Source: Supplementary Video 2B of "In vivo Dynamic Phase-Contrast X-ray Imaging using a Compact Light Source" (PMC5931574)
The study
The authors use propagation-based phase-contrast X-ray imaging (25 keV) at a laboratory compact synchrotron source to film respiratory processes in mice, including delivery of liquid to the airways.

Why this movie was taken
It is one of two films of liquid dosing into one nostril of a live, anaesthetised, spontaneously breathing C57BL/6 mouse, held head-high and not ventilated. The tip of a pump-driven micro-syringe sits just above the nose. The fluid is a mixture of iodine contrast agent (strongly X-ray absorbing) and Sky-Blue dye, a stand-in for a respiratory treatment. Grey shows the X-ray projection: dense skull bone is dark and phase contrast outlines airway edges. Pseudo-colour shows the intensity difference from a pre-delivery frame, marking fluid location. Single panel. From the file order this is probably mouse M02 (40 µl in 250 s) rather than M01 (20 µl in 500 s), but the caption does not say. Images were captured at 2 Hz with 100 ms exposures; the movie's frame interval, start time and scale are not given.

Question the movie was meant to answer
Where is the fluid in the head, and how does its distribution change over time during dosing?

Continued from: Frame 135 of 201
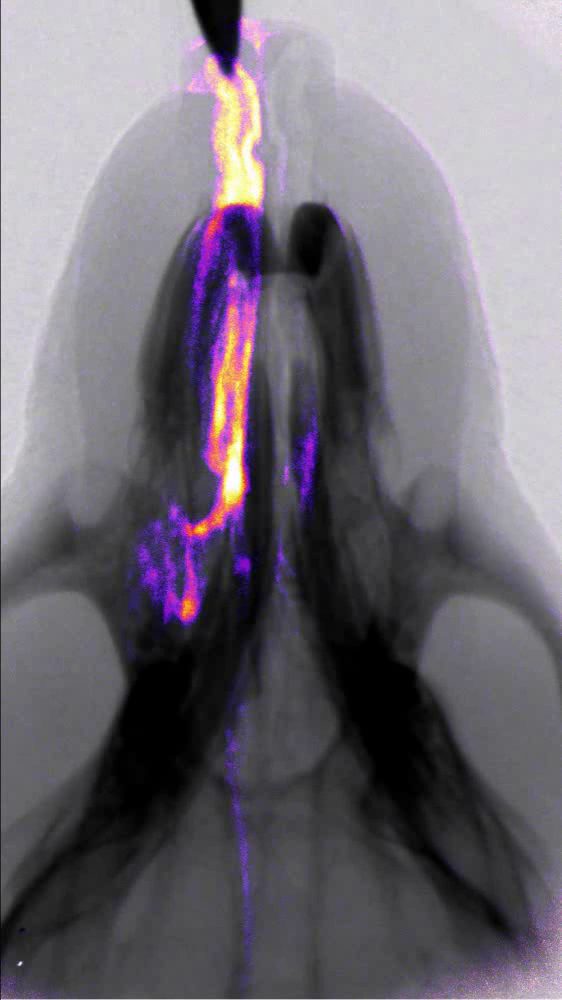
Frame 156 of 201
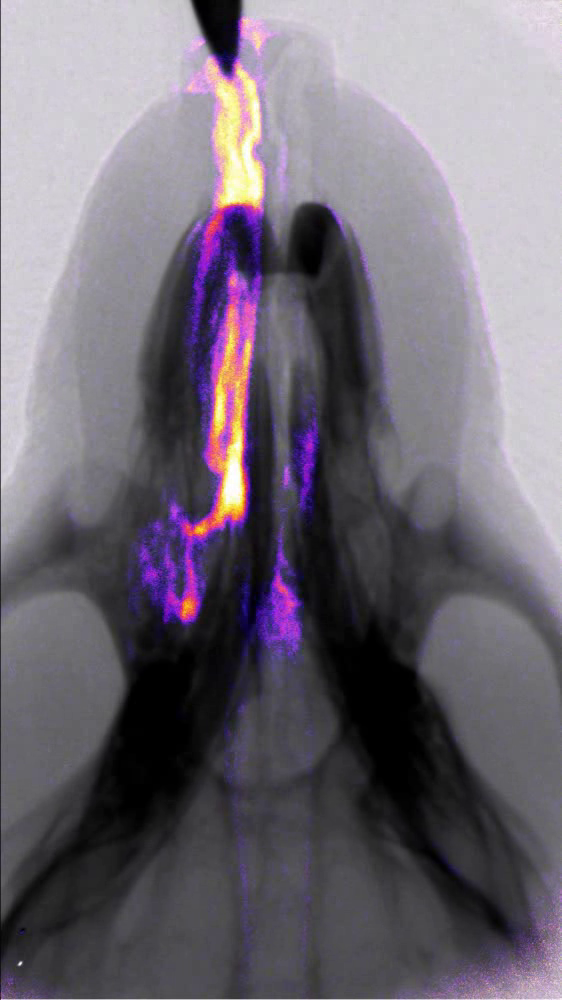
The nasopharynx has bridged at least twice more, and liquid has again been carried forward to the region behind the septum. A plug lies far back at frame 143, sits at the limit of view at 144 and leaves only a trace at 145. At 147 a larger plug is back at the limit; at 148 a weaker band spans both walls much farther forward, and it has gone by 149. If this is the same liquid, it moved throatward and then noseward, as breathing could drive it.

By frame 151 films line both walls and the midline trail behind the septum has brightened, so a plug probably passed between samples, coating the previously almost clear opposite wall. At 154 a streak runs forward from that trail beside the opposite strand, which then stays about a quarter stronger than at frame 150. Forward-moving liquid has therefore probably fed that side again.

At frame 156 a broad patch appears at the front of the nasopharynx, tapering forward along the midline trail. It could be another plug pushed forward by expired air, or fresh drainage: the dosed-side track's small bead, which lengthened by 139, has almost vanished, so that track refills and empties intermittently. The anterior passage and lateral recess keep their load.

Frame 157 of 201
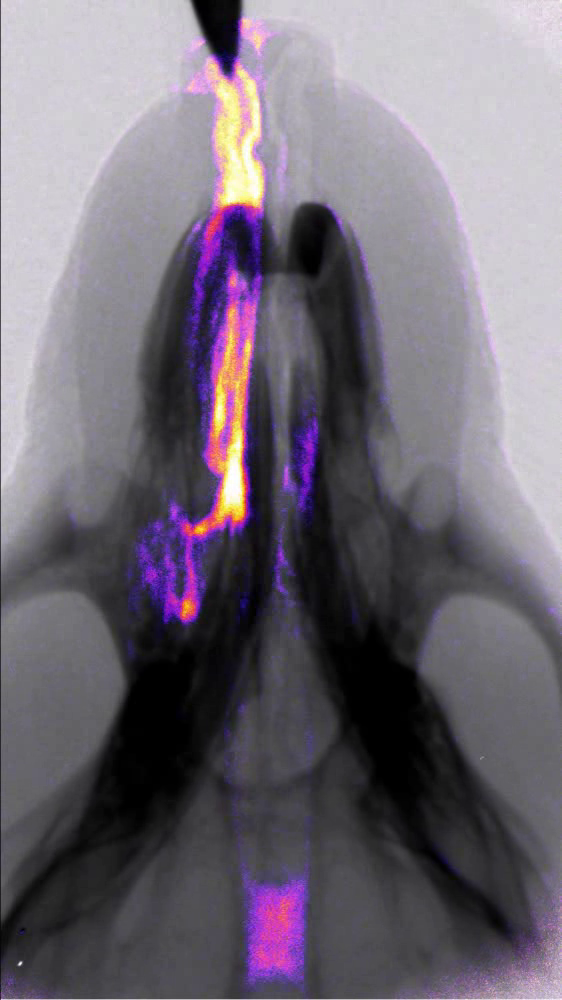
The nasopharynx has filled with a long liquid plug far back toward the throat, probably including liquid that sat behind the septum one frame earlier. That patch has gone, leaving only a thin midline trail, and the wall films at frame 156 look too faint to have supplied this much liquid. Travel that far within one frame interval fits a plug pushed by inspired air better than film drainage or cilia, although the transit itself was not captured. A plug returning from beyond the view, as probably happened at frame 147, is the main alternative.

Iodine signal spans both walls and is strongest centrally, as expected for a filled, rounded lumen; wall films alone would be strongest at the edges. Both ends curve inward like menisci, so this is the best evidence yet for brief airway closure, though the projection still cannot prove it.

Breathing may be shuttling plugs back and forth here. The main column, lateral recess and opposite strand barely change, so mainly the loose liquid moved.

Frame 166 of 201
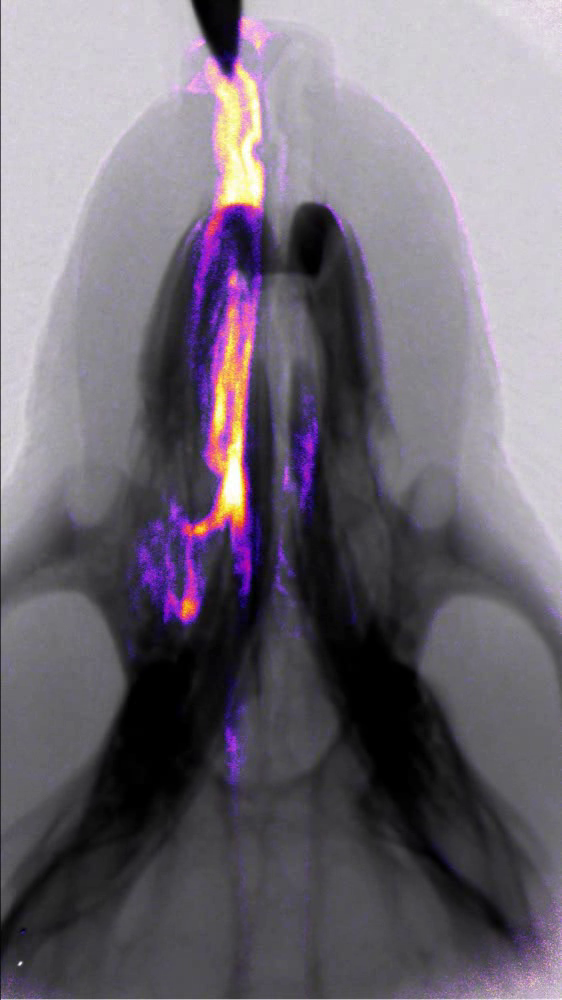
The nasopharynx has reopened after its longest plug and has begun another fill cycle from the dosed side. The plug is gone by frame 159, leaving films on both walls, strongest roughly where it sat. This fits a moving plug coating the lumen, as suggested earlier. No new patch appears nearer the nose, so the bulk probably went throatward, though whether swallowed or inhaled cannot be seen. The films fade to traces by frame 163, probably by draining or thinning under airflow.

Meanwhile, the dosed-side track nearest the septum regrows its tail, short at frame 160 and longer by 165. A bead appears at the front of the dosed-side nasopharyngeal wall around frame 165 and thickens by 166. This order, track first and rivulet second, strengthens the case for a bone-hidden link between them. The refill is slow compared with the plug's abrupt exit, as expected for seepage from a pump-fed reservoir. The anterior passage, lateral recess and opposite strand barely change.

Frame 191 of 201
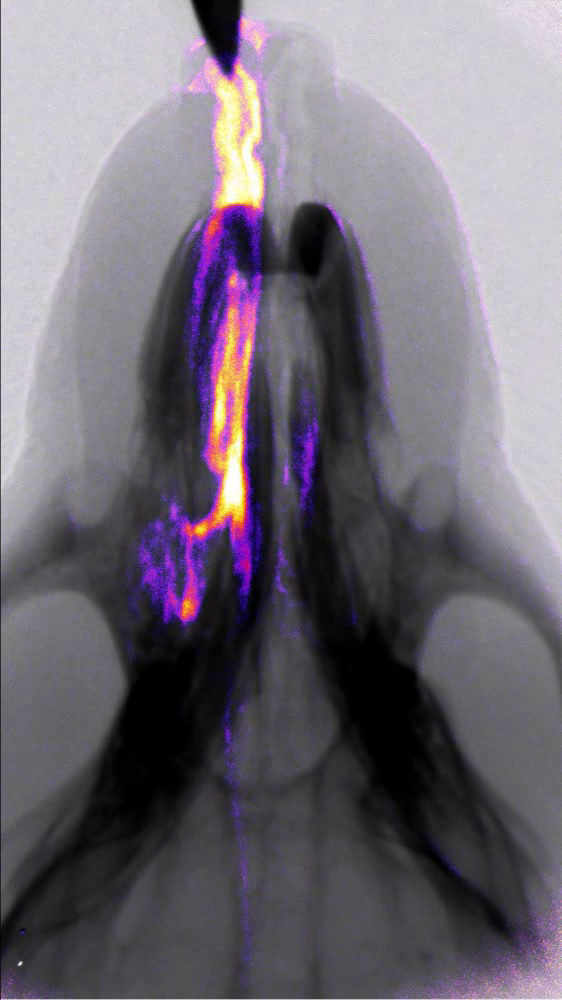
The nasopharynx is now draining as a thin, fairly steady wall film, with no bridge or abrupt clearing seen in this interval. The bead on the dosed-side wall has stretched into a continuous trail by frame 170, running back to the limit of view. The trail is still there at frame 191, although its front part has become fainter and narrower, while the opposite wall stays almost clear.

Gravity probably drew the bead into a rivulet, with seepage from the dosed passage then sustaining it. The track nearest the septum keeps its tail throughout, so this time the rivulet thins without obvious emptying of its likely source. In narrow, liquid-lined airways, a film must exceed a critical thickness before surface tension can close the lumen; this one is probably too thin and one-sided. A brief plug could still have been missed.

The anterior passage, lateral recess and opposite strand barely change, so inflow and drainage may be close to balanced, or pumping may have stopped with most liquid held by capillarity.

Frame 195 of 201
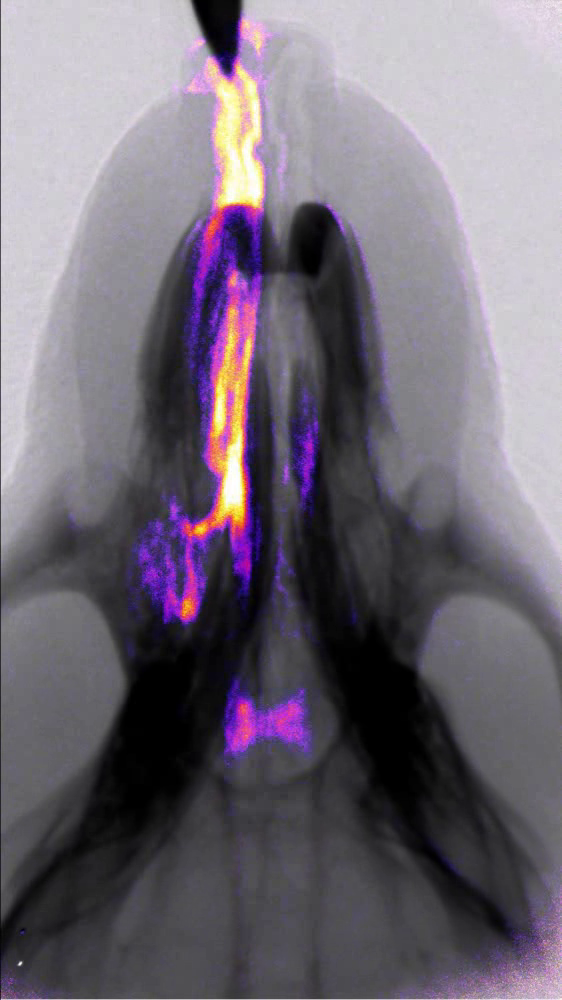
The nasopharynx is moving a liquid plug toward the nose, against gravity, the clearest evidence yet that plugs can travel forward. The dosed-side rivulet thickened at frame 192. At 193 a band spanned both walls near the throat end of the view, then sat progressively farther forward at 194 and 195. Expired air probably pushed it, although breathing could move it back and forth between samples.

The plug also seems to collect the rivulet: they join at frame 194, and by 195 the plug is stronger while the wall behind is almost clear. A moving plug grows when it picks up a thicker film than it leaves behind. Its concave faces fit menisci, and its weaker centre suggests thinning there, perhaps approaching rupture.

Closure followed the thin-film stage quickly, so my expectation that this film would not bridge needs qualifying; the plug may instead have formed from liquid beyond view. The main column, lateral recess and opposite strand barely change.

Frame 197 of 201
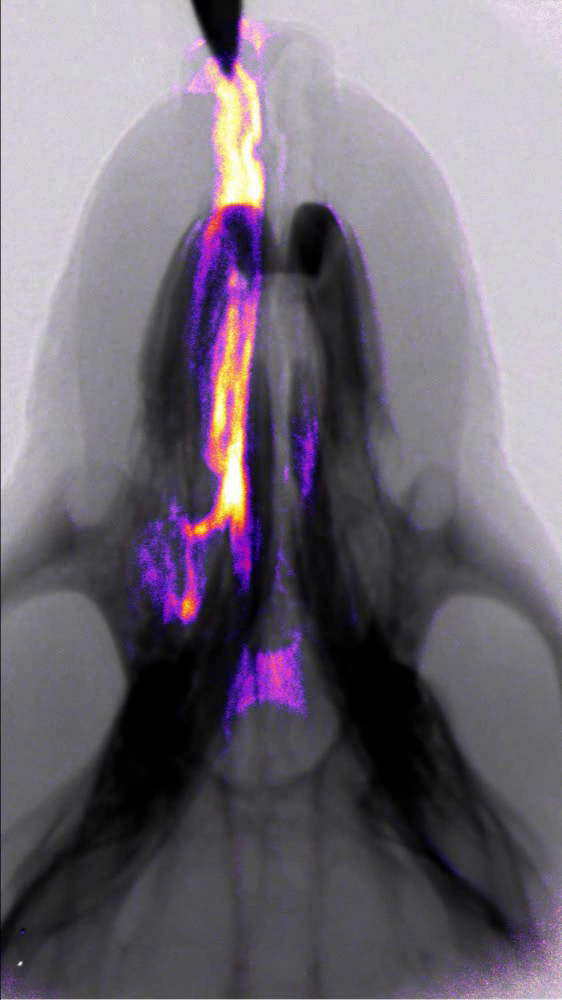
The nasopharynx is still carrying its plug toward the nose, but the advance is slowing: the plug moves clearly forward by frame 196 and only slightly farther by 197. Expired air probably still drives it against gravity, with resistance perhaps rising as the lumen narrows behind the septum. Breathing sampled at different phases could also make an oscillating plug look like a slowing one.

The plug has filled in across its middle, so my suggestion that its weak centre was approaching rupture now looks wrong. Liquid from the thick sides probably redistributed as the airway narrowed; the dark stripe now crossing it is probably overlying bone. The rear face stays concave, like a meniscus, and a thin trail remains on the dosed-side wall behind it, as expected when a moving plug deposits a film. A narrow arm reaches forward along the opposite wall, perhaps by capillary wetting. The main column, lateral recess and opposite strand barely change, so transfer into that passage is not evident.

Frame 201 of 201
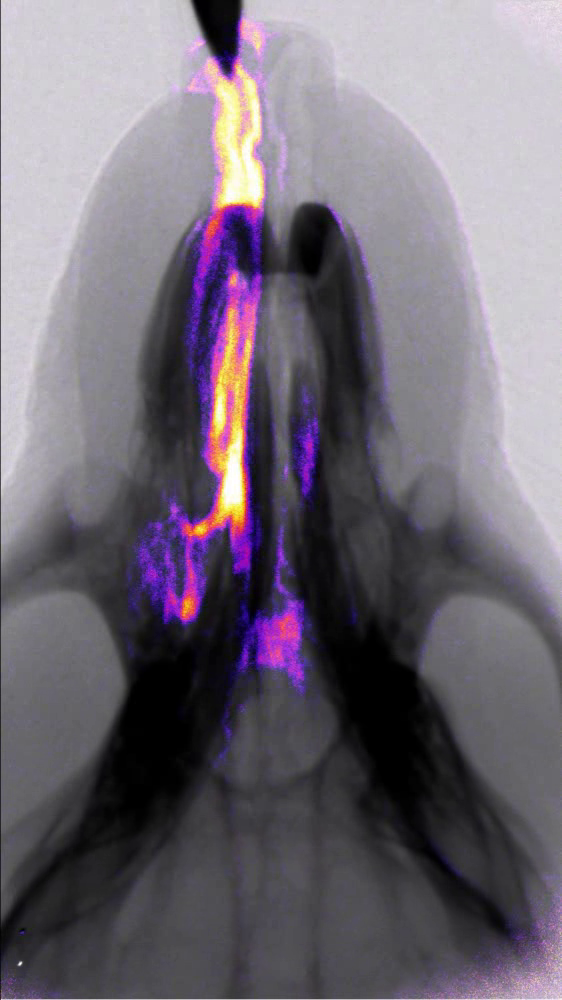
The nasopharynx has pushed its plug farther toward the nose, to the region just behind the septum. The plug only crept forward through frame 200, then advanced clearly at 201, so the slowing I noted was temporary. Uneven expiratory pushes, or breathing sampled at different phases, could explain this stop-and-go motion.

The plug is now narrower and its iodine signal stronger, as expected if the same liquid is squeezed into a tapering lumen. Its front meets the midline trail, which has also strengthened, so liquid is probably wicking forward along it. Behind the plug, thin remnants on both walls suggest a deposited film. The opposite passage's strand has not grown, so transfer there remains unproven.

The dosed-side track's tail has shortened slightly, perhaps by seepage. The anterior passage and lateral recess still hold their load: most visible liquid stays on the dosed side, while airflow and gravity shuttle a smaller, mobile portion through the nasopharynx.

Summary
The mouse nose carries air through paired, folded passages that join in the nasopharynx; liquid placed in one nostril is held by capillarity and moved by gravity and airflow. The passages were undosed at frame 1. A drop crept down the syringe tip, swelled at frame 19, entered as a bolus at frame 20 and reached the turbinates and a lateral channel by frame 21. From about frame 26 a lateral recess, possibly the maxillary sinus, became wet, and it then held liquid. Liquid appeared far behind the main column at frame 37 and drained throatward as a wall rivulet by frames 45–62. At frames 63–65 that rivulet was abruptly cleared as iodine appeared behind the septum and in the opposite passage. Thereafter the anterior load changed little, while the nasopharynx repeatedly filled, bridged (frames 78, 83, 100, 113–114, 143–144, 147–148, 157, 193 onward) and cleared. The last plug moved toward the nose from frame 193 to 201, probably driven by airflow. Cilia are too slow to explain these jumps, although slower ciliary transport cannot be excluded.

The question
The movie answers this partly: clearly for where the detectable fluid lies in projection, less so for exact anatomy and fate. Most visible fluid stays in the dosed passage from nostril to turbinates, plus the lateral recess (frames 21, 62, 201). A smaller fraction reaches the nasopharynx (frame 37 onward) and the opposite passage, which gains signal in steps (frames 64–65, 80 and 153–154) while its nostril never visibly fills. Distribution changes from abrupt entry (frames 19–21) to a nearly stable anterior load with intermittent posterior drainage. Overlapping bone hides depth and connecting routes, signal strength is not a direct volume, and swallowing or aspiration lies out of view. Without a frame interval, rates cannot be given.

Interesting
First, nasopharyngeal plugs seem to move both ways: toward the nose at frames 78–80, 147–148 and 193–201, and toward the throat at frames 113–114, 143–144 and probably 156–157. Breathing may shuttle doses and briefly close the airway. I am fairly confident of the forward motion in the last sequence, less of its cause or of full closure. Anaesthetised mice breathe roughly 70–260 times a minute, depending on the drug [PMC8493718], so at 2 Hz capture successive frames can fall in different breaths and the last advance probably spans several. Faster imaging with synchronised airflow and breathing records would test this.

Second, the opposite passage gained liquid mid-nose just as liquid left the nasopharynx and appeared behind the septum (frames 63–65 and 79–80). Expired air may push liquid around the back of the septum, so one-sided dosing may not leave an untreated control side. Confidence is moderate; CT after dosing, or dye histology, could locate the route.

Third, the lateral recess kept its load while the nasopharynx cycled (frames 62–201). It may be a poorly drained pocket that prolongs local treatment exposure. Retention is clear, but its identity and mechanism are uncertain. CT, longer imaging after pumping stops, and comparison with mice lacking ciliary motility could separate trapping from slow ciliary clearance.

